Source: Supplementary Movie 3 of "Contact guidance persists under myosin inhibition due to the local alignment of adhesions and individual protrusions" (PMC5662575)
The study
The authors film cultured human cells on fibrous scaffolds and in collagen gels, with and without inhibitors of non-muscle myosin II, to ask how cells sense and respond to fiber alignment.

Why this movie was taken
It is the control condition, with no inhibitor. One HT-1080 human fibrosarcoma cell sits on a flat scaffold of electrospun polycaprolactone fibers, about 700 nm in diameter, mostly aligned and coated with fibronectin. Green is EGFP-paxillin, which marks adhesions; magenta is Ruby-Lifeact, which marks actin; blue is fibers seen by confocal reflectance. Small focus changes alter fiber brightness, so some fibers look dim in some frames. Single panel; each frame is a maximum projection of a confocal z-stack. The methods give 2 min between stacks for this type of movie; there are 10 frames. No clock or scale bar is visible in the frames seen; the stated pixel size of 0.08-0.10 µm would make the field roughly 50-65 µm wide if the file was not rescaled.

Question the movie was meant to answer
How do the cell's protrusions and adhesions behave over time in relation to the direction of the fibers?

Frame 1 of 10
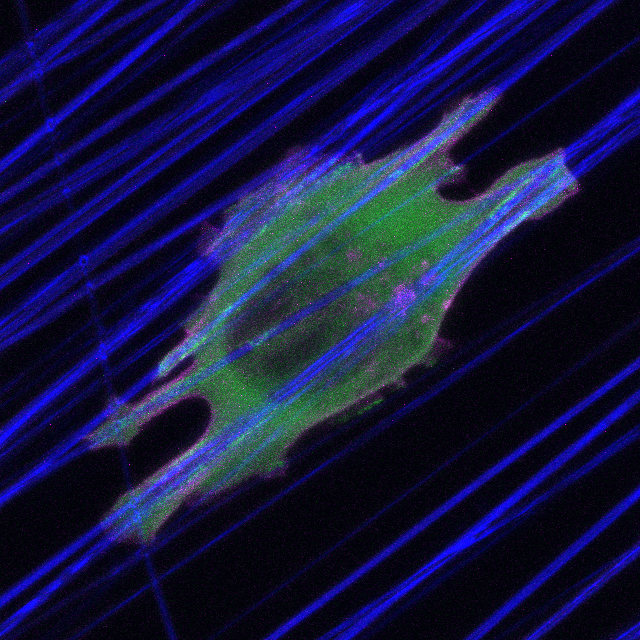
This fibrosarcoma cell shows cell crawling reduced to its essentials: actin polymerization pushes the membrane out, integrins grip fibronectin on the fibers, and paxillin joins the adhesion complexes that form there. In migrating cells generally, myosin II pulls on actin bundles anchored at these adhesions; some pull is needed for them to mature and elongate, though growth tolerates a large drop in tension [PMC3726642] and small adhesions can last when myosin II is inhibited [PMC12386929]. A fiber about 700 nm wide offers a long track for adhesion growth but little width, so tension along it could be sustained better than tension across it. With myosin II uninhibited, the movie asks whether protrusions and adhesions behave differently along and across the fibers.

The cell is already polarized along the fibers, though with no obvious single front: it sends arms along fiber bundles at both ends. Paxillin is concentrated in streaks running along fibers in the arms and under the body, above a diffuse cytoplasmic pool that is dimmer over the nucleus. Between arms, the edge curves inward with a thin Lifeact rim, as expected of membrane under tension between anchored points. Small, ragged, actin-rich protrusions also line the flanks, so the cell is probably probing sideways too. Lifeact clusters beside the nucleus may be vesicles or dorsal actin structures. One frame cannot show which protrusions last.

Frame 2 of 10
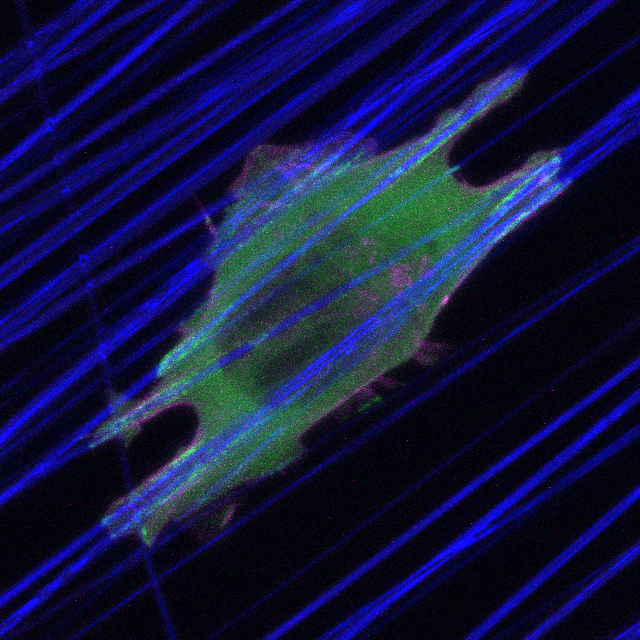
The cell is extending along the fibers in one place while holding and tightening its grip in others. One arm advances about 3 µm along its bundle, if the stated pixel size holds, and its neighbour at the same end stops: its broad tip narrows, drawing back slightly, and fiber-parallel paxillin streaks stand out within it. The arms at the opposite end also slim around paxillin-rich streaks. Probably, loosely held membrane is withdrawing while myosin-loaded adhesions anchored along the fibers keep each arm in place. Beside one of these arms a short, bright paxillin streak has formed on the single fiber that crosses the others, where only diffuse signal lay before, so the cell has started an adhesion well off its main axis.

The flanks exchange one probe for another. Ragged actin-rich protrusions on the upper flank give way to a broader thin sheet, which reaches about 2 µm farther sideways, and a narrow spike pointing across the fibers; the lower flank puts out faint new lobes with little gain. The spike carries some paxillin, so sideways contact may start adhesions; whether they last is untested. Beside the lower flank, a short paxillin streak nearly parallel to the fibers persists, probably under a very thin lamella.

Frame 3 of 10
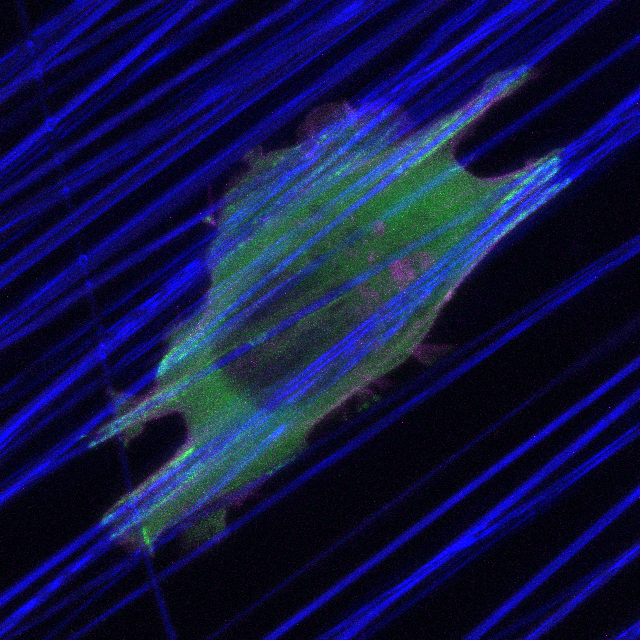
The cell is holding its ends in place while rebuilding its flanks. Along the fibers, the arm that advanced has stalled; it and its neighbour now taper around fiber-parallel paxillin streaks, which fits the idea that these adhesions hold while loose membrane withdraws.

On the upper flank, the corner of the thin sheet draws back and a rounded, Lifeact-rich lobe pushes out nearby. Paxillin signal fills what remains of the sheet, including faint streaks along fibers, so a sideways probe may be partly stabilized where it meets new fibers. The spike shortens and changes angle, leaving a paxillin spot near its base. Beside the lower flank, the short paxillin streak breaks into dots, suggesting disassembly.

One exception is telling: near the lower end, a bright paxillin streak lengthens along the fiber that crosses the others. Adhesion direction there follows the local fiber rather than the cell's long axis.

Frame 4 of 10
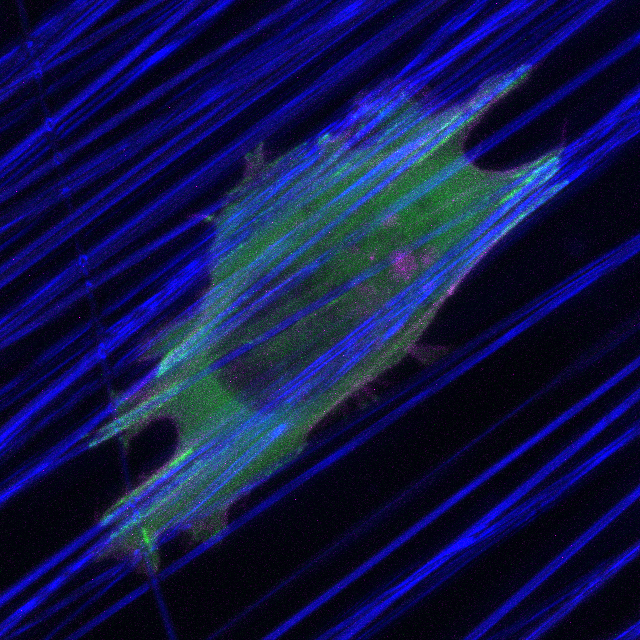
The cell is filling in along the fibers between grips that stay put. Most arm tips barely move, but the curved edges between the paired arms advance by roughly 1 µm at both ends. Cytoplasm is probably spreading into these bays while the arms' adhesions hold. In one upper arm, paxillin streaks sharpen along the fibers and beside its inner edge, whereas the thin Lifeact spike at its tip points across them and shows no clear paxillin.

The flanks keep exchanging one probe for another. The rounded lobe on the upper flank has gone, and ragged membrane now lies farther along that flank, with faint paxillin streaks following fibers. A forked protrusion grows nearby. The paxillin dots beside the lower flank dim further, supporting disassembly.

At the lower end, an actin-rich sheet spreads around the crossing fiber, and the paxillin streak there lengthens outward. The same sheet sends a point about 2 µm along the neighbouring arm's bundle, ahead of that arm's adhesions, so it explores both fiber directions at once. The growing streak strengthens the case that local fiber contact can guide adhesion growth even across the cell's axis.

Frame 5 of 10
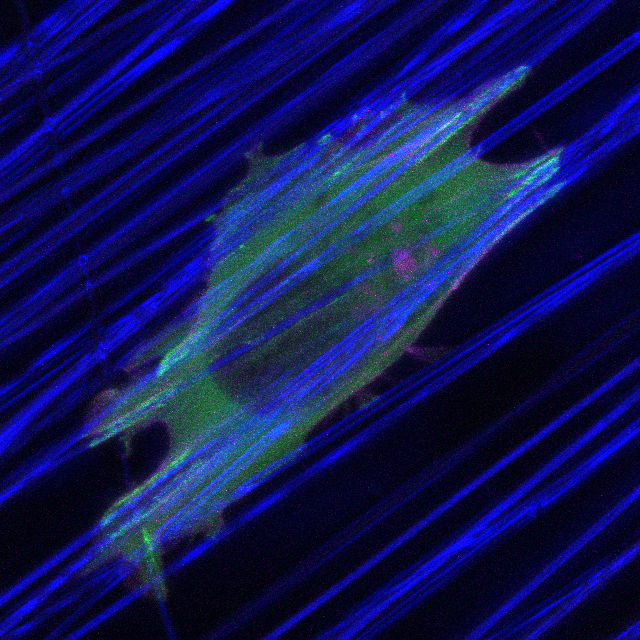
The cell now makes its clearest advance along the one fiber that crosses the others. Its lower-end protrusion lengthens by about 2 to 3 µm, with paxillin reaching farther out along the fiber as the broader lobe on the adjoining flank shrinks. The point on the neighbouring arm's bundle also gains about 2 µm, still ahead of that arm's bright paxillin streak. Protrusion and adhesion growth probably reinforce each other on such tracks, so geometry alone does not bar sideways growth. What matters is having a continuous fiber to grip.

On the upper flank, the ragged actin-rich membrane withdraws, leaving curved edges between small paxillin-rich points on fibers, which probably act as anchors. The fork shortens, yet the cell body fills in behind its base, so a failed probe can still leave a small sideways gain. A rounded, Lifeact-rich lobe appears beside the other lower arm, with no strong paxillin streaks yet.

The established fiber-parallel adhesions of the main arms hold, while the bays between them keep filling slightly. The Lifeact spike at one upper tip swings inward over the bay, still without clear paxillin.

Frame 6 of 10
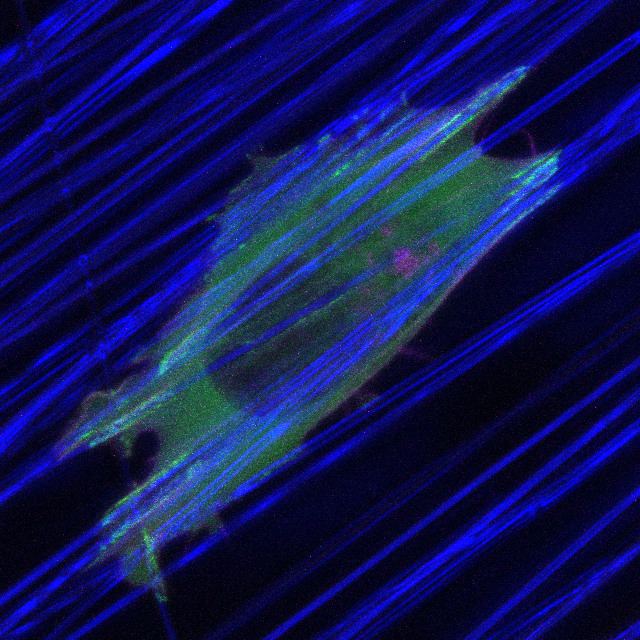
The cell now turns a loose probe into an advance along the fibers. The rounded lobe beside one lower arm, which lacked strong paxillin streaks, spreads forward as a thin Lifeact-rimmed sheet. Its tip extends about 2 to 3 µm along the bundle, with a new fiber-parallel paxillin streak just behind it. Actin-driven protrusion probably came first, and adhesions then assembled on the fiber it covered. The older streak beside it stays put, so the arm gains ground without giving up its grip. The neighbouring lower arm shows the same order: a paxillin spot now sits on the bundle its pointed extension had already covered, just beyond the end of its older streak.

The protrusion on the crossing fiber stalls, but paxillin brightens close to its tip, so that gain is probably being secured. Sideways, the thin Lifeact fan on the lower flank narrows to a spike while the upper flank's concave edge fills in slightly. The bay between the lower arms also narrows.

At the opposite end, the arm tips hold. The Lifeact spike there now arches across the bay with only faint, diffuse paxillin, so it is probably unanchored along most of its length.

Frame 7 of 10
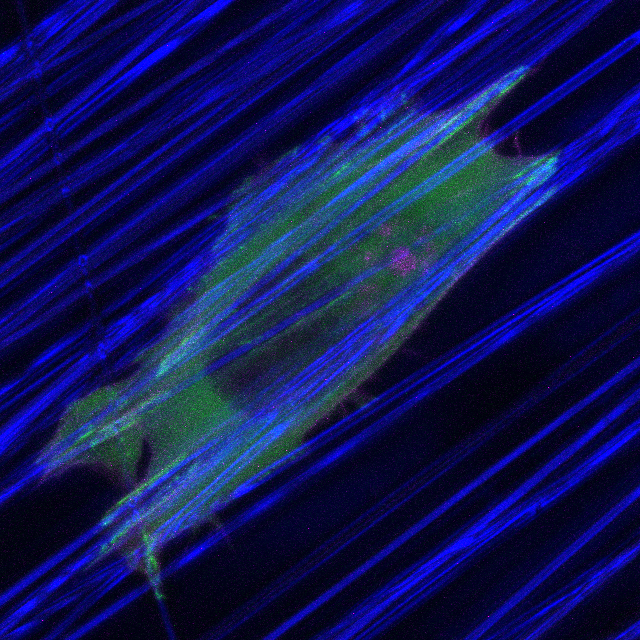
The lower end is now the cell's most active front, and it advances both along the fibers and between its arms. The arm that spread last frame extends its tip another 2 µm or so along the bundle, while diffuse paxillin fills the sheet behind it. Its bright fiber-parallel streaks stay well behind the new tip, again consistent with protrusion leading and adhesion maturation following.

Between the lower arms, a small paxillin-bearing projection on the crossing fiber widens into a web that spans most of the bay, leaving only a slit beside the cell body. That fiber probably served as a bridge, supporting sideways spreading across an otherwise open gap.

Farther along the same fiber, the loose lobe withdraws but the paxillin-rich strand holds its tip: adhesion outlasts unsupported membrane. The lower flank's lobe likewise shrinks to a thin spike, and the upper flank's spike disappears. At the opposite end, both arms hold while the arching Lifeact spike shrinks to a remnant.

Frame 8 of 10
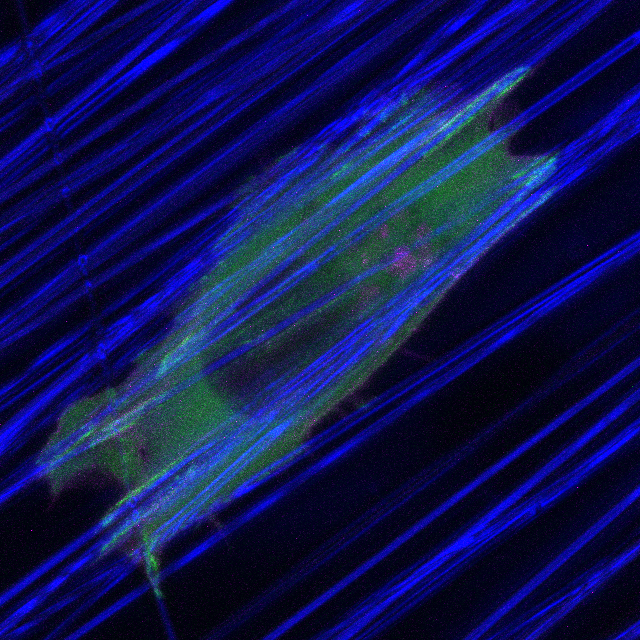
The cell is sealing the gap between its lower arms, so two separate grips now sit within one nearly continuous front. The web on the crossing fiber has merged with the cell body, shrinking the slit to a small remnant, and faint paxillin follows that fiber through the sheet. This supports the bridge idea: sideways spreading lasts where a fiber carries it.

The more advanced arm gains little length, but its adhesions catch up: the new paxillin streak brightens along the bundle almost to the tip, probably securing ground the membrane took about 2 min earlier. The neighbouring arm's paxillin spot has likewise joined its older streak. A thin sheet also drops from the advanced arm's inner side to a pointed, Lifeact-tipped corner over open space. No paxillin streak marks that corner, so it is probably unanchored. The paxillin-rich strand farther along the crossing fiber holds.

At the opposite end, both tips stay put while the bay between them fills by 1 to 2 µm, and a faint Lifeact-rimmed membrane appears beside the upper arm. The upper flank pushes a thin, actin-rich sheet toward that arm but withdraws slightly farther back: again, local exchange around stable, fiber-parallel adhesions.

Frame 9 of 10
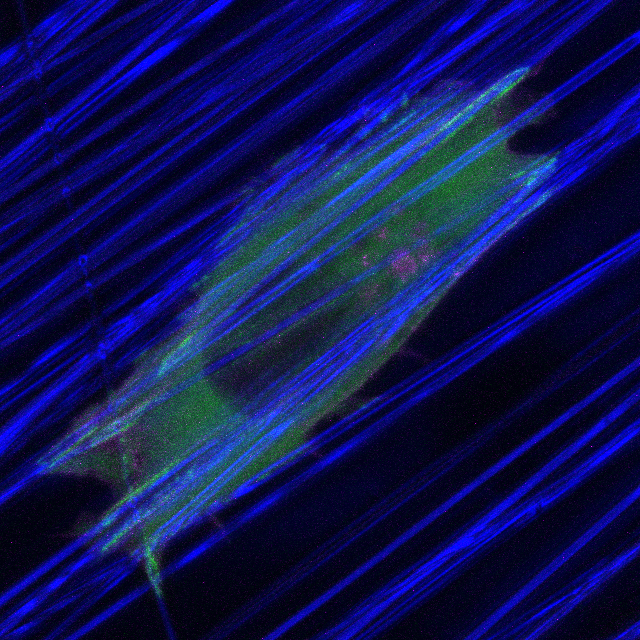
The cell is pulling back the loose membrane of its recently advanced lower arm while keeping the ground gained along the fibers. The broad lobe on the arm's outer side and the pointed corner on its inner side withdraw by roughly 2 µm, but the tip stays at the same place on its bundle, tapering around fiber-parallel paxillin streaks. This supports the earlier guess that the corner was unanchored. The web between the lower arms survives, and paxillin now forms a beaded line along its crossing fiber, probably adhesions strengthening the bridge. The strand farther along that fiber holds too.

New probing continues. A faint Lifeact-rich lobe and spike emerge beside the neighbouring lower arm, without clear paxillin. At the opposite end, a ragged actin-rich sheet pushes about 3 µm past the bay's edge along the fiber between the stationary arm tips, and the adjacent upper flank spreads slightly. Beside the lower flank, scattered paxillin becomes a short streak along a fiber, suggesting renewed adhesion there.

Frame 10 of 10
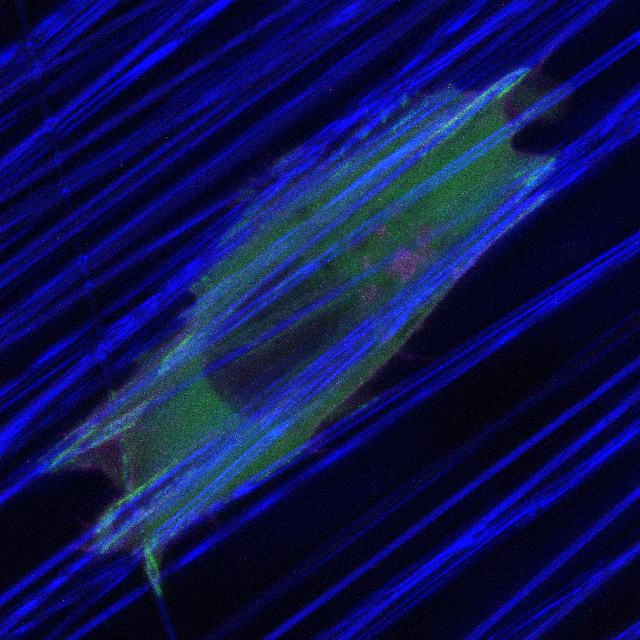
The cell ends the movie probing mostly along the fibers, while its established adhesions decide which gains it keeps. At the upper end, the thin sheet broadens and moves roughly 2 µm farther along the fiber between the two arms. Its faint, diffuse signal and lack of clear paxillin streaks suggest that protrusion is again leading adhesion. A thin Lifeact spike also extends ahead of one arm, though the paxillin end of both arms stays where it was. On the adjacent flank, faint loose membrane shifts between fiber-parallel paxillin streaks that were already there, so these probably anchor the edge without carrying it farther sideways.

At the lower end, the web's outer part thins and its edge curves inward, yet paxillin still marks the crossing fiber behind it. The neighbouring arm loses its loose side lobe as paxillin brightens near its tip, and the strand on the crossing fiber holds.

Across these frames, probes form in many directions, but lasting gains mostly follow fibers, including the misaligned one: the cell covers about a fifth more area than at the start, nearly all of it gained at the two ends. Myosin's role cannot be judged from this control alone.

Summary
Actin assembly pushes the membrane out, and paxillin-containing adhesions on the fibers help decide which extensions last. Times assume 2 min per frame. From 0 to 2 min, one upper arm extended about 3 µm and then held, while neighbouring arms narrowed around fiber-parallel paxillin streaks. By 2 min an adhesion had started on the fiber crossing the others; from 2 to 8 min the protrusion there lengthened about 5 µm, paxillin filled toward its tip by 10 min, and the strand persisted to 18 min. From 8 to 12 min, a lower arm advanced about 5 µm along its bundle. Diffuse paxillin filled the new sheet first, and a streak reached almost to the tip by 14 min. From 10 to 14 min a web closed most of the gap between the lower arms along the crossing fiber. By 18 min, loose membrane had withdrawn, but the arm's adhesions and paxillin on the crossing fiber remained. The upper bay filled forward and a new sheet entered it. The covered area rose by about a fifth, mostly in the first 8 min and nearly all at the two ends, while the edge of the nucleus facing the lower end moved 2 to 3 µm that way. Myosin-generated tension may stabilize these grips, but tension was not measured.

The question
Probes form in many directions, but lasting extensions mostly follow fibers, and nearly all elongated adhesions parallel the fiber beneath them, typically within about 5°. On the lower flank, a thin Lifeact fan crossing a gap narrows to a spike without a paxillin streak (frames 4-7), and a thin spike is still there at the end; the body edge behind it retreats. The main arms' adhesions hold once formed. The crossing-fiber adhesion (frames 2-10) shows that local fiber direction can override the cell's axis. The upper flank first gains about 2 µm sideways (frame 2) and later gives most of it back along its middle; only the part next to the upper arm, over closely spaced fibers, stays spread. The movie therefore answers partly: the directional pattern is clear for this cell, but one cell over 18 min cannot give lifetimes or separate adhesion selection from simple lack of substrate. It says nothing direct about myosin. In the companion movie with ROCK and MLCK inhibitors, the cell still lies along the fibers with mostly short adhesions, so full contractility is probably not required for alignment, though that too is one cell.

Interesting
A single crossing fiber carries both a persistent strand and a web between two arms (frames 6-10). Such junctions might let cells spread or turn across aligned matrix. Fibroblastic cells on suspended fibers similarly attach sideways extensions to neighbouring fibers and then fill in a sheet, though without a crossing fiber to follow [PMC7374753]. I am confident about the growth, less so about the function. Scaffolds with defined crossings, or laser cutting of the crossing fiber, could test it.

Paxillin beside the lower flank fragments and dims to roughly a third by frame 4 but never vanishes, then recovers into a streak at nearly the same place (frames 1, 4, 5 and 10). A residual adhesion may have regrown on its fiber, or a thin lamella may simply have rested more or less closely on it. Confidence is low. Faster imaging with membrane and integrin labels would distinguish these.

Lifeact clusters stay on the same side of the nucleus throughout, although both ends extend. They may be actin around endosomes or Golgi, or reporter collected in lysosomes. Persistence is clear; identity is unknown. Phalloidin staining with organelle markers would help. Tracking more cells could then show whether their position predicts migration direction.

